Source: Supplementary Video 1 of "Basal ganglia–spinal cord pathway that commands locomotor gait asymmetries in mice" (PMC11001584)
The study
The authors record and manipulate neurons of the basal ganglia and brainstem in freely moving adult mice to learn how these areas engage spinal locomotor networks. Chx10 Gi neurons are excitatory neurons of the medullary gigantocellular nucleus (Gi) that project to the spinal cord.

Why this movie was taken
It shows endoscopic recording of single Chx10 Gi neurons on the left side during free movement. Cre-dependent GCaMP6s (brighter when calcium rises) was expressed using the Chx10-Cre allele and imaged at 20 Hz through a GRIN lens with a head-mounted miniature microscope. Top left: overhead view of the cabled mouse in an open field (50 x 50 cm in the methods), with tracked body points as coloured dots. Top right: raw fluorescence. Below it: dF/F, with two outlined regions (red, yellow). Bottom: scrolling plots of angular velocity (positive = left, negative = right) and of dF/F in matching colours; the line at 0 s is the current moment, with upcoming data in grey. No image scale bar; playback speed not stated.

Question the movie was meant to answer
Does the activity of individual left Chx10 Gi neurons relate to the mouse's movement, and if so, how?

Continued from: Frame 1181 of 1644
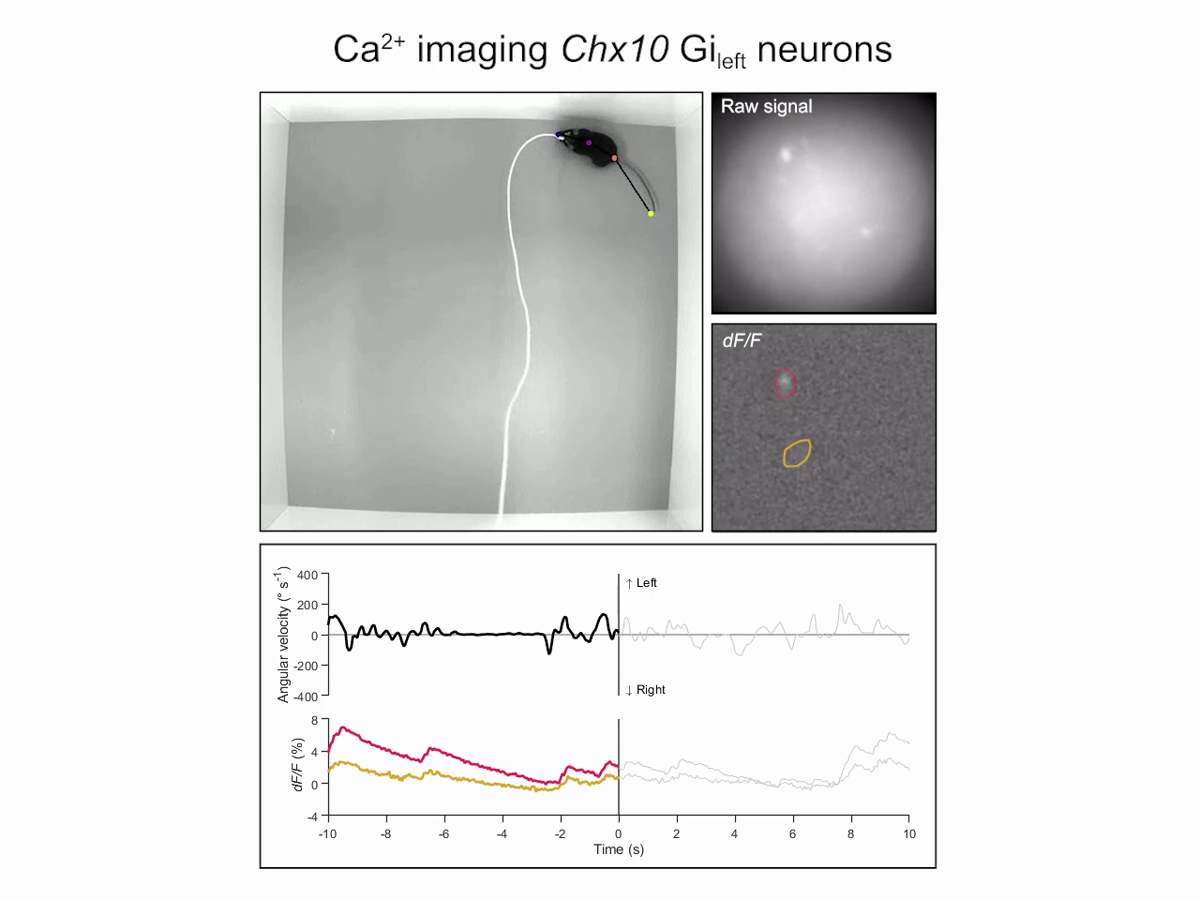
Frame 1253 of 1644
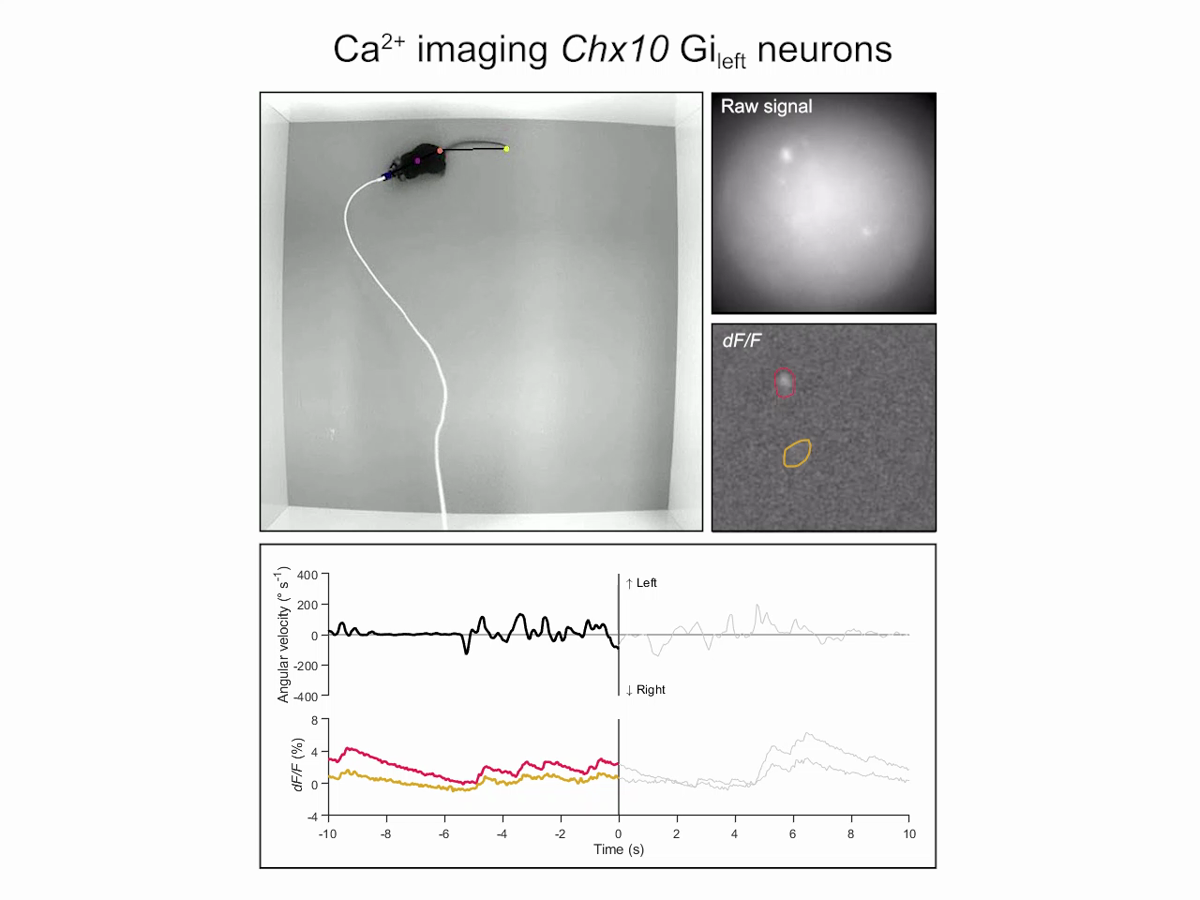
Both left Chx10 Gi neurons fire in two more leftward episodes during an advance of about 22 cm along the wall, but lose calcium between them, including through the fastest stretch of walking. The first swing, near 110°/s, mainly brings the mouse from a tilt toward the wall to nearly parallel with it, and lifts the stronger cell from about 1.7% to 2.7% dF/F. It comes while forward progress has briefly slowed. So a modest steering correction can recruit these cells when it is brisk, which qualifies the earlier suggestion that small corrections need little from them. A weaker leftward rotation, near 45°/s, during the fast stretch adds almost nothing.

The second episode joins leftward rotations of about 85 and 65°/s and angles the body some 40° away from the wall. The stronger cell rises from about 1.3% to 3%, and its neighbour steps up less, to just over 1%. Firing probably recurs with each steering movement rather than running steadily through the bout.

A rightward swing of nearly 90°/s is now well under way and has already cut that angle to about 25°, as both signals fall. It is still recent for slow GCaMP6s.

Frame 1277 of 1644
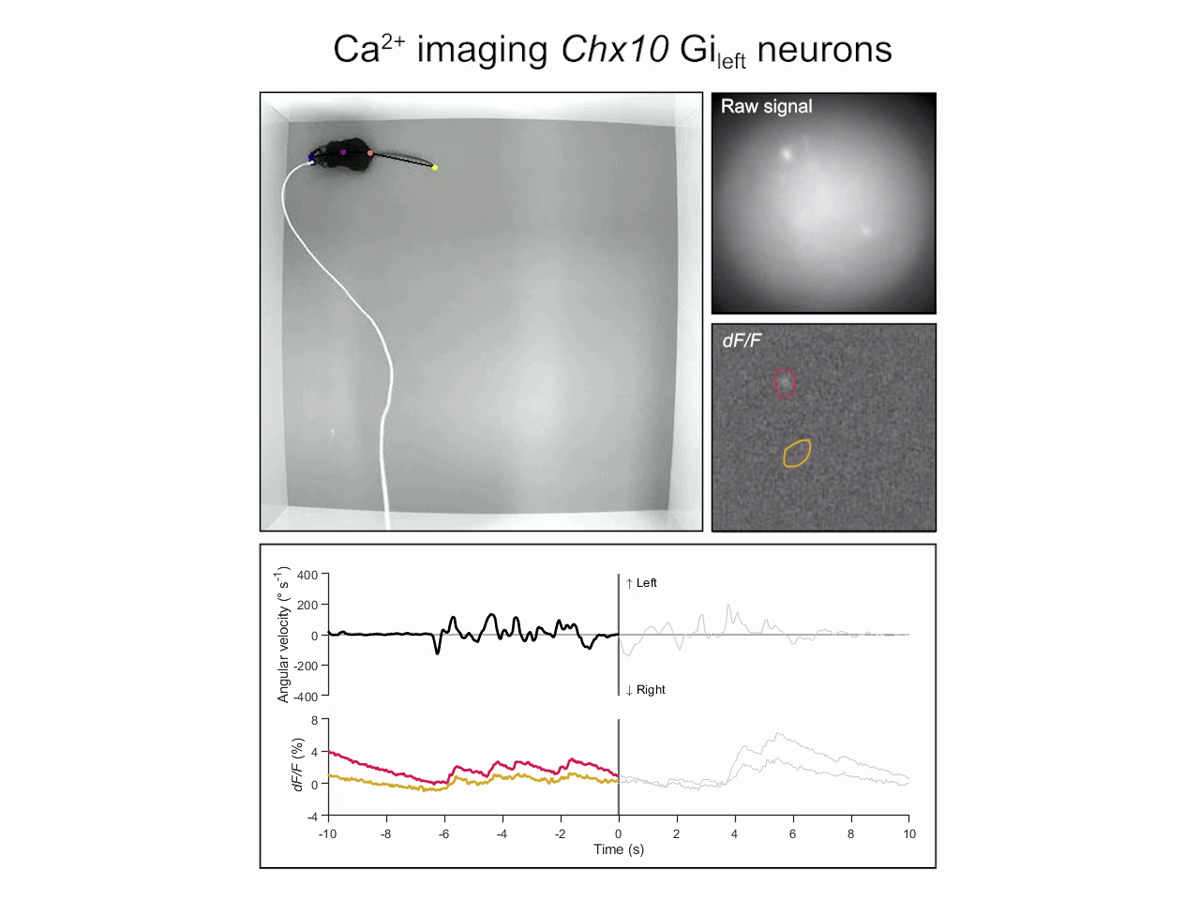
Both left Chx10 Gi neurons stop showing recruitment as the mouse steers right, back parallel with the wall. The right swing peaked near 90°/s and was too recent to judge before. It has now undone the earlier 40° leftward angle without evoking a calcium rise. Over about 1 s the mouse advances some 8 cm toward the corner and slows, while the stronger cell falls from about 2.5% to 1% dF/F and its neighbour from about 0.6% to 0.2%. This pairs a leftward and a rightward correction within one walking bout, and only the leftward one was followed by calcium entry, which supports direction rather than steering itself.

The stronger signal falls from 2.4% to 1.2% in about 0.8 s, against about 1.1 s over the same range while the mouse held still. That is only slightly faster: weak firing may have slowed the earlier fall, or active inhibition may hasten this one, but noise in a single decay could also explain it.

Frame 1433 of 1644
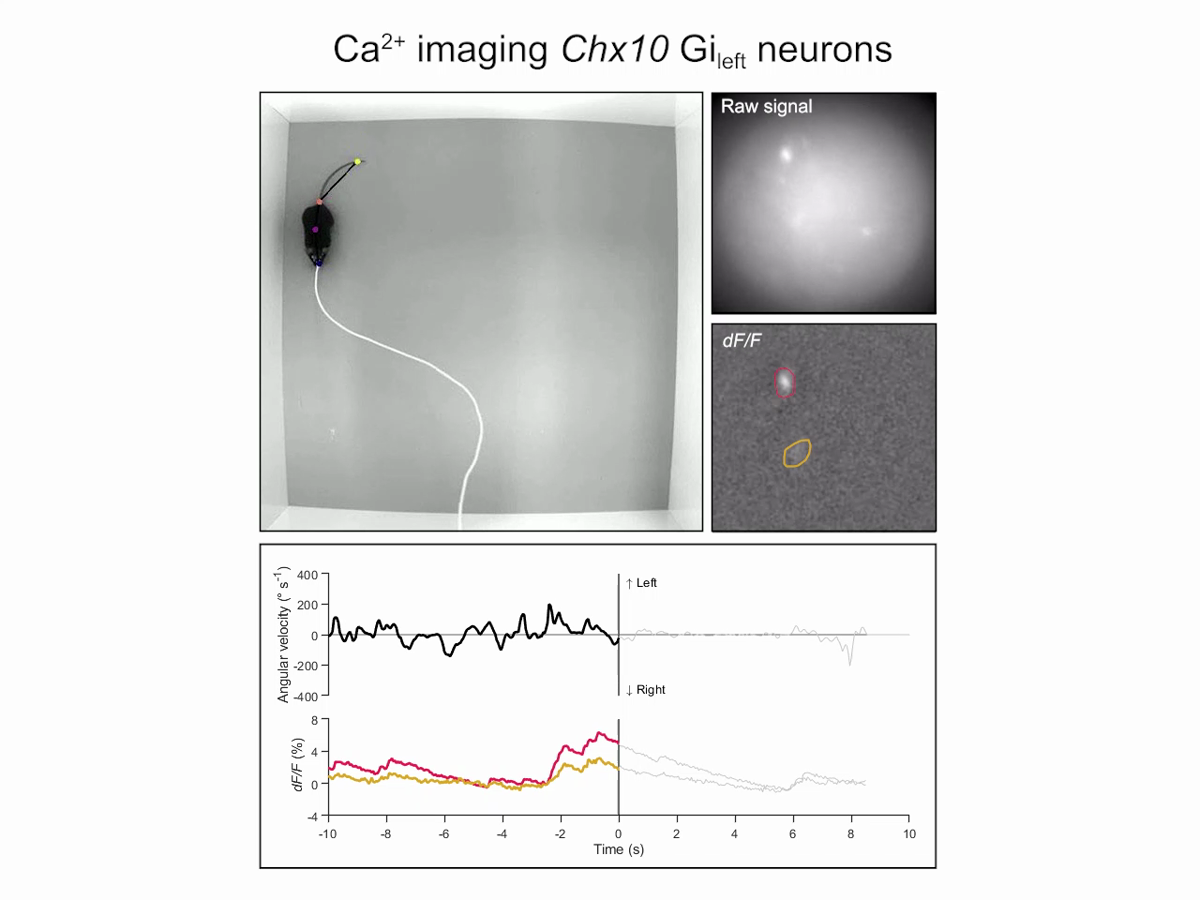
Both left Chx10 Gi neurons fire in two bouts as the mouse makes another large left turn out of the corner, but stay near baseline while it rears there. First, a right swing near 140°/s is accompanied by calcium falling to about baseline. A leftward rotation of up to about 75°/s is followed by a step of under 1% in the stronger cell. The mouse then appears to rear, its head and forequarters reaching up the corner walls for over a second. Brief right and left swings of the upright body, the left one near 130°/s, bring no rise and then a step of only about 0.5% in both cells. Seen from above, rotation of a reared body is a poor measure of bending, so this swing is a weak test; rearing itself evokes no strong firing.

Back on the floor, the head bends left at about 180°/s and the stronger cell jumps from near zero to 4.5%, its neighbour to about 2%. Both dip as rotation slows, then climb to about 6% and 3% with a swing of only 95°/s as the mouse lines up with the wall, having turned roughly 120°. Renewed firing on uncleared calcium probably makes this second peak higher. Both signals fall as it walks off with slight rightward rotation.

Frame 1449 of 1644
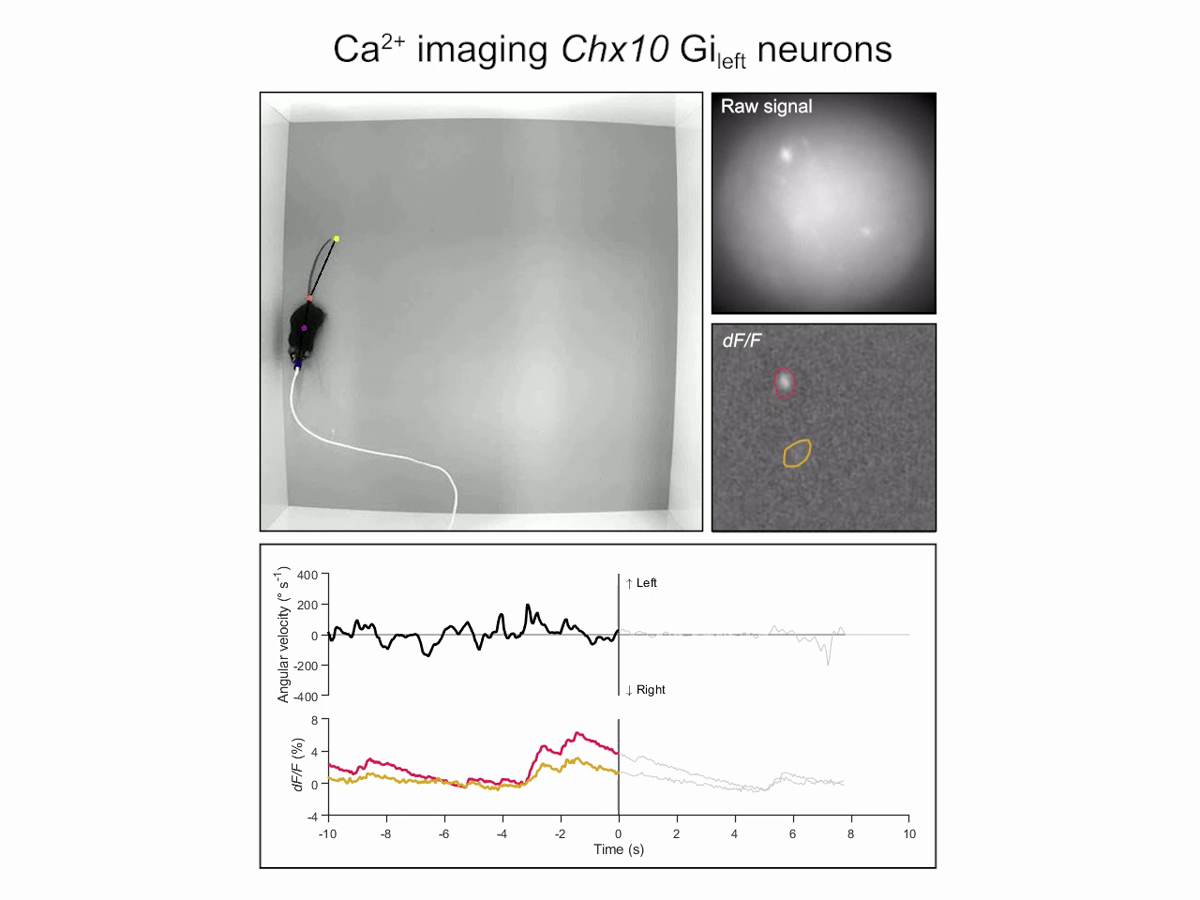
Both left Chx10 Gi neurons clear calcium without visible renewed firing as the mouse walks along the wall and drifts right. In about 0.6 s it covers roughly 10 cm, slowing toward the end, while the stronger cell falls from about 5% to 3.7% dF/F and its neighbour from about 2% to 1.3%. The slight rightward rotation already under way, now under 40°/s, tilts the body only about 10° toward the wall before giving way to a faint leftward one.

This repeats the pattern after earlier corner turns: strong recruitment ends with the left turn, and neither stepping nor mild rightward steering renews it. The stronger signal takes about 0.75 s to fall from 4.5% to 3.4%, the same as it did while the mouse held still after an earlier turn, so clearance alone could explain the decay, though weak firing could hide within it. The leftward rotation is too recent to judge.

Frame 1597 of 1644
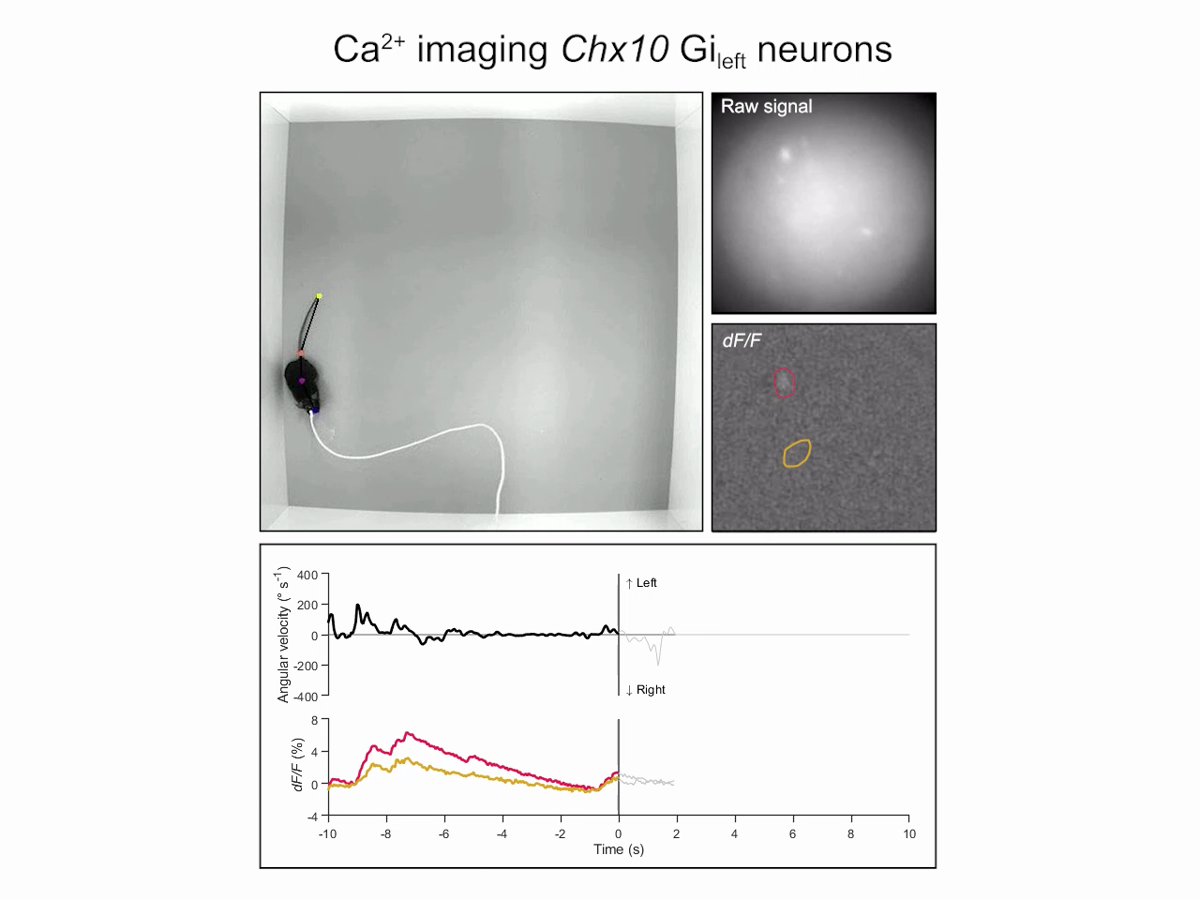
Both left Chx10 Gi neurons lose their calcium as the mouse stops and stands still, then gain it again when the head bends left on the spot. The mouse walks about 6 to 7 cm in the first second. A faint leftward rotation, near 35°/s, is followed by a step of only about 0.6% in the stronger cell. Over roughly 4 s of near-zero rotation, that cell falls from about 3% to -0.6% dF/F and its neighbour to about -1%, so again standing still draws no visible sustained firing.

A left swing of only about 60°/s then moves the snout left while the hindquarters barely shift, and both signals climb almost as rotation begins, to about 1.3% and 0.7%. The two rises are nearly equal, unlike the usual twofold difference. This argues against scattered light from the stronger cell alone, although both started below zero, so a shared background change may contribute. The response fits recruitment by leftward head bending rather than walking. A right swing near 200°/s is due in about 1.4 s.

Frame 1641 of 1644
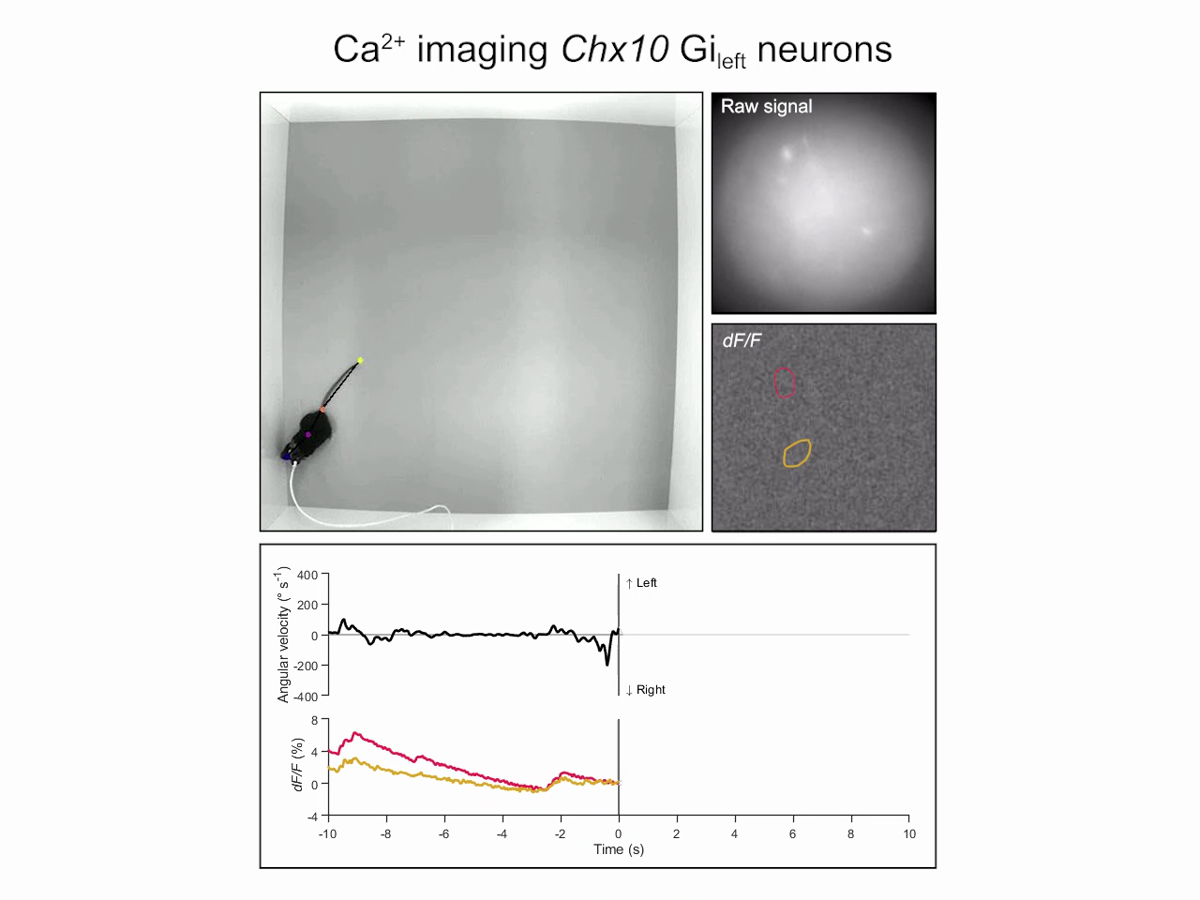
Both left Chx10 Gi neurons lose the calcium gained during the head bend and gain none as the mouse turns right toward the corner. The animal advances about 7 cm, then nearly stops while its snout leads a rightward swing that peaks near 200°/s; head to tail base, it rotates about 50°. The stronger cell falls from about 1.3% to 0% dF/F and its neighbour from about 0.7% to 0%, with only small fluctuations. Because little residual calcium remains to mask new firing, this is a cleaner test than most earlier right turns, although the peak came only about 0.4 s before the end, and a late or weak response could be missed.

The contrast with the previous left swing, which raised calcium at only 60°/s, again points to direction rather than speed. Across the recording, these two cells are probably recruited mainly by active leftward bending, not by walking, stillness or held posture. That fits the known ipsilateral role of Chx10 Gi neurons, but it remains a correlation in two cells, and some left swings drew little response.

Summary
Chx10 Gi neurons send excitatory commands from the brainstem to the spinal cord, in other work mainly to the same side. Times below count from the start of the roughly 60 s plotted record.

Two left-side cells repeatedly gained calcium together as the mouse turned left, then lost it over seconds as GCaMP6s cleared. In the cleanest early case (about 12.5 s), the stronger cell rose from near 0 to 3.7% dF/F. A larger left turn took the cells to about 7.5% and 4% (about 19 s). Further left movements at about 24, 29–32, 35, 39–44 and 49–51 s recruited them again, sometimes adding new calcium to an uncleared load. The two signals come from separate spots, with no matching change in the tissue between them, so scattered light is unlikely to explain their shared timing.

Rightward turns near 200°/s (about 15 and 59 s) brought no visible rise. Calcium also fell during straight walking, stops and held bends to the left (about 35–39 s) or right (about 23 s), and stayed near baseline during a rear (about 48 s). At about 57 s a leftward head bend in place raised both signals from below zero.

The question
Yes: these two left Chx10 Gi neurons become active with active leftward turning or head bending, and not visibly with rightward turning, straight walking or standing still. Frames 489 and 521 compare similar left and right turns. Frames 661 and 1641 show that speed alone does not recruit the cells, and 897, 1181 and 1597 show that forward travel is unnecessary. Over the whole record, the rate of calcium rise follows signed angular velocity (correlation about 0.6 for the stronger cell and 0.5 for its neighbour) better than unsigned turning speed (about 0.3). Across about 30 left movements, response size ranks with heading change (0.70) somewhat better than with peak speed (0.59).

The movie answers clearly for direction but only partly overall. Some left swings drew little response (189, and one during the rear before 1433). The large left turns came out of corners, so wall contact could contribute. Slow GCaMP6s cannot fix firing onset, residual calcium may hide weak firing, and nothing here tests causation.

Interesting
First, leftward rotations during brisk walking, above about 8 cm/s, added almost nothing (about 0.1% on average in six, one of them 97°/s), whereas left movements of under about 36° made below 4 cm/s added about 1.3% (twelve). The cells may drive head and trunk bending more than steering within a stride. But the walking rotations were mostly weaker and often fell on a high calcium load. Confidence is low to moderate. Matching rotations across speeds, with electrophysiology, would test this. Starting bend does not explain the differences: two strong responses (about 24 and 29 s) began with the head bent right.

Second, signals reached their lowest levels late in the record: the neighbour sank to about -0.8% and -1% during long stillness (1181 and 1597), and the stronger cell to about -0.5% in the second. Subtracting local background from the raw images leaves this drop, so shared background alone does not explain it. Weak ongoing firing may cease at rest, or bleaching may lower the baseline. Confidence is low. Single-unit recording during rest and walking could separate these.

Third, an unoutlined bright spot in the raw images stays flat throughout, once background is removed, while the two cells rise and fall. It could be a Chx10 Gi cell with another role, an unhealthy overexpressing cell, or autofluorescence. In other work, up to half of imaged Chx10 (V2a) Gi neurons rise at locomotor arrest, though unreliably (PMC7821901); this spot shows no such rise here. Confidence is low. Longer recording, then checking Chx10 identity histologically, would test it.

